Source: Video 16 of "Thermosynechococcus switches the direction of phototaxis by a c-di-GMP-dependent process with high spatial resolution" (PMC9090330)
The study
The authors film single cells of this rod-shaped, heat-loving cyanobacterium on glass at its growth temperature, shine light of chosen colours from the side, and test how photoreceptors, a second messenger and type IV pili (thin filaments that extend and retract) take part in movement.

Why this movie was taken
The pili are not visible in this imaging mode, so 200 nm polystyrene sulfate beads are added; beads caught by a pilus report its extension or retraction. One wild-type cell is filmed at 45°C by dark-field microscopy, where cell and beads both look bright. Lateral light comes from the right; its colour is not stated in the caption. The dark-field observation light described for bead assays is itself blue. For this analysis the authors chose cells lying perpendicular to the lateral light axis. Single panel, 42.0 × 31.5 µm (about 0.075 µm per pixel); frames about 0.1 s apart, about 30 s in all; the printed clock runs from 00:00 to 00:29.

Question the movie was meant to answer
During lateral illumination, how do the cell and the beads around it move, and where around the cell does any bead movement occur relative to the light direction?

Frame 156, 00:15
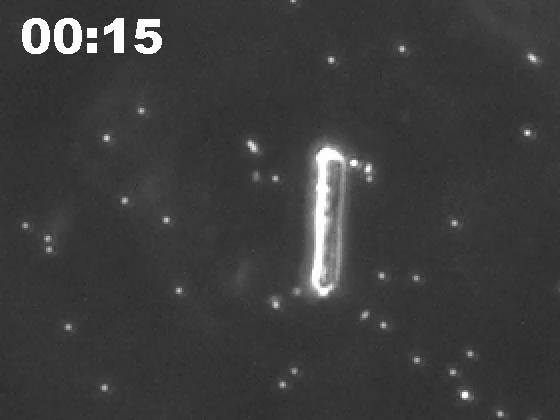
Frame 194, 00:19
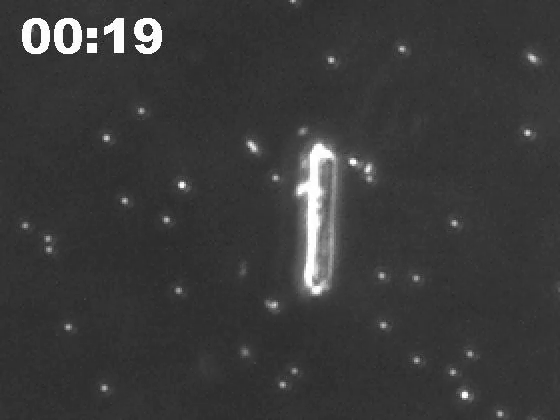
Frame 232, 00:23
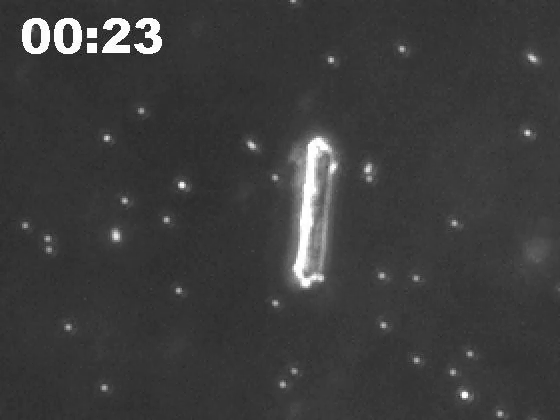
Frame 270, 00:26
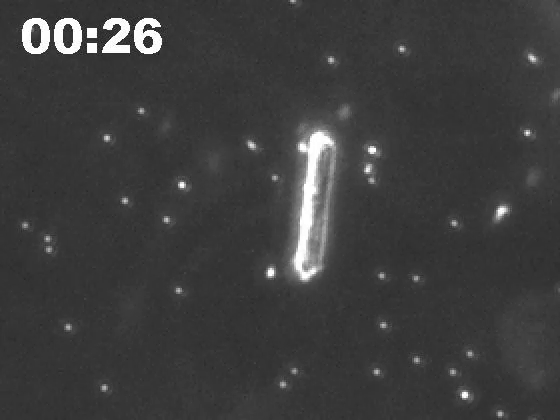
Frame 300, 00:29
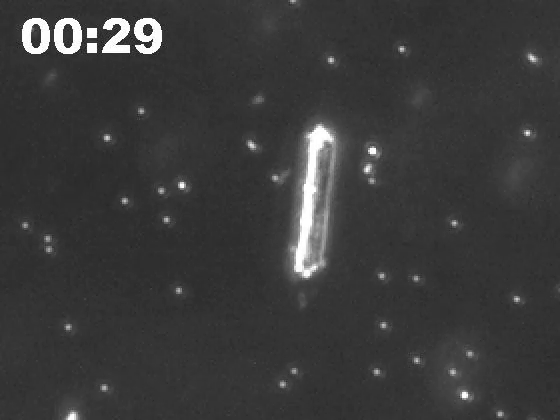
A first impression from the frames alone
Very long, constant-speed bead approach that converges on the trailing pole. Seen: a bright bead closes on the trailing pole's shaded corner at a nearly constant 3 µm/s for about 5 s, with sideways sway that shrinks near the cell, and stops on contact. The notes start the run at about 16 µm; the sheet shows a candidate for the same bead still farther out at frame 214, but its identity is not certain. Inference: a single retracting pilus longer than the 11 µm rod, or a bundle, or pili joined end to end or entangled with shed filaments. Labelled pili sampled in the companion videos reach only about 4 µm, so the usual picture does not explain this reach. Local flow is the main rival; immobile beads cannot exclude it, but another bead moving the opposite way argues against a uniform flow.

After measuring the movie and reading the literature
A 22-micrometre reel-in toward a cyanobacterial cell
In one event at one cell, a small bead moved at a steady 3 micrometres per second for about 22 micrometres, twice the cell's length, to the shaded side of one cell end, as if reeled in on an unseen line much longer than any pilus run plotted in the paper.

What could not be tested comes first: the filament is invisible, no bead movie of a pilus or retraction mutant exists, the extension was not filmed, and this is one event at one of three cells.

Type IV pili pull this cyanobacterium along, and a bead stuck to a pilus reports its length over time. Paper and companion movies suggest a reach of up to about 10 um. One bead here comes from much farther away.

The observation is real and larger than described. The bead enters the left edge of the field, out of focus, around frame 200 and is followed in every frame from 206 until it meets the shaded flank about 1 um above the trailing pole tip near frame 276. Its distance falls from 21.8 to 0.6 um at 3.1 um/s, with 0.17 um scatter about a straight line. The paper's retraction speed in negative phototaxis is 2.79 +/- 0.27 um/s. Only the blurred first second reads faster (3.9).

The fluctuations argue for a tether. Across the line the bead jitters by 0.40 um per frame, close to loose beads (0.46-0.49); along it, by 0.16 um, a variance ratio of 0.15 (0.08-0.28). Free diffusion along the line would leave more than 0.36 um of scatter. Departures are mostly inward and end with the bead back on the same line, as slack in a line of set length would give. Loose beads show no comparable common drift, though none shared the exact path and one on the far side drifted 2.6 um/s the other way from the cell. Two measurements are less tidy: sideways steps do not shrink steadily, and the anchor position is recovered only when later frames are included.

The tether's identity is inferred. One very long pilus or a bundle fits the steady speed. A shed filament hauled in by several pili stays possible but needs seamless handovers.

Other long runs in this movie start about 8-10 um away, Video 15's at about 10 um, and labelled pili in Videos 17 and 19 reach about 5 um. A still of delta-pilB shows no bead accumulation.

The paper plots the tail of this very run: its last ~7.4 um is a blue trace in Fig 7F, cut by the panel edge. Fig 7D stops at about 9 um, and the passages read never discuss reach. Literature I could open gives no retraction of this length.

Verdict: a well-measured, single extreme case of a known behaviour. Labelled pili with beads in a wider field would decide whether it is one filament.

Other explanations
(1) Local flow, about 0.03. Loose far-field detections at frames 195-300 (274 steps; short fragments, not independent) drift -0.36 +/- 0.28, -0.47 +/- 0.30 um/s, with isotropic jitter 0.46 by 0.49 um. The 7 fragments in the left part (x<200) after frame 206 have x-speeds from -3.6 to +2.1 um/s, mean about -0.35. Flow does not suppress jitter along one axis. Against my reading: no loose bead shared exactly the same path, and one bead right of the cell (frames 253-272) drifted rightward at 2.6 um/s, with jitter typical of loose beads (0.44 by 0.61 um).
(2) Several beads joined into one track, about 0.02: continuous in crops and kymograph.
(3) Bead on a shed pilus, slime or other thread, hauled by a shorter pilus or hand over hand, about 0.35. A single pilus of usual reach (10 um or less) could not haul 22 um; a relay would have to be seamless. Not excluded; the absence of any other long event speaks for it as much as for one rare pilus.
(4) Bundle versus single filament: not separable here.
(5) Thermal or optical drift toward the cell, about 0.02: loose beads do not show it and speed hardly changes with distance.
(6) Editing or stage artefact, below 0.02: no duplicated frames; stuck beads stay in place.

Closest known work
Nearest: the source, PMC9090330 (opened): same assay, cell and speed, with the tail of this same run plotted. Left as new: the total reach of at least 21.8 um and the fluctuation evidence for a tether.
PMC12024867 (opened): review; Thermus thermophilus retracts at 3 um/s by beads, comparable with Thermosynechococcus; mean pilus length 3 um. PMC13759059 (opened): Synechocystis minor pilin sets give short, hyper-dynamic or long, sparse 'grappling hook' pili; the functional split (not lengths) is confirmed in T. vulcanus; no 22 um retraction in passages read. PMC12288463, PMC7690835 (opened in part): cyanobacterial pilus reviews; no such length found. PMC4390875, PMC7076178 (opened in part): thick pili 'more than 2 um', type IV pili 'several um', can bundle. PMC11178785 and PMC4449605: seen in search only. Nakane & Nishizaka 2017 (PNAS, Synechocystis) was not found in the searchable set, so its reach is unchecked.

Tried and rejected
Rejected: a false join at frame 214; uniform flow; a relay with pauses (frames 213-216 and 237-239 are inward jumps that rejoin the same line). Free-anchor fitting is ill-conditioned on early frames (results given above). The automated run finder returned 38 run fragments in Video 16, with this one run cut into pieces, and 238 in Video 15, the longest 9.0 um; it under-counts length and in Video 15 often measured from the wrong pole (reach values up to 32 um discarded). The longest Video 15 runs were re-measured by hand from its coordinates to the nearest pole (about 8-10 um). This is a weak negative: it could not recover the known 22 um run whole, so the kymographs, where the run is visible, carry the comparison.

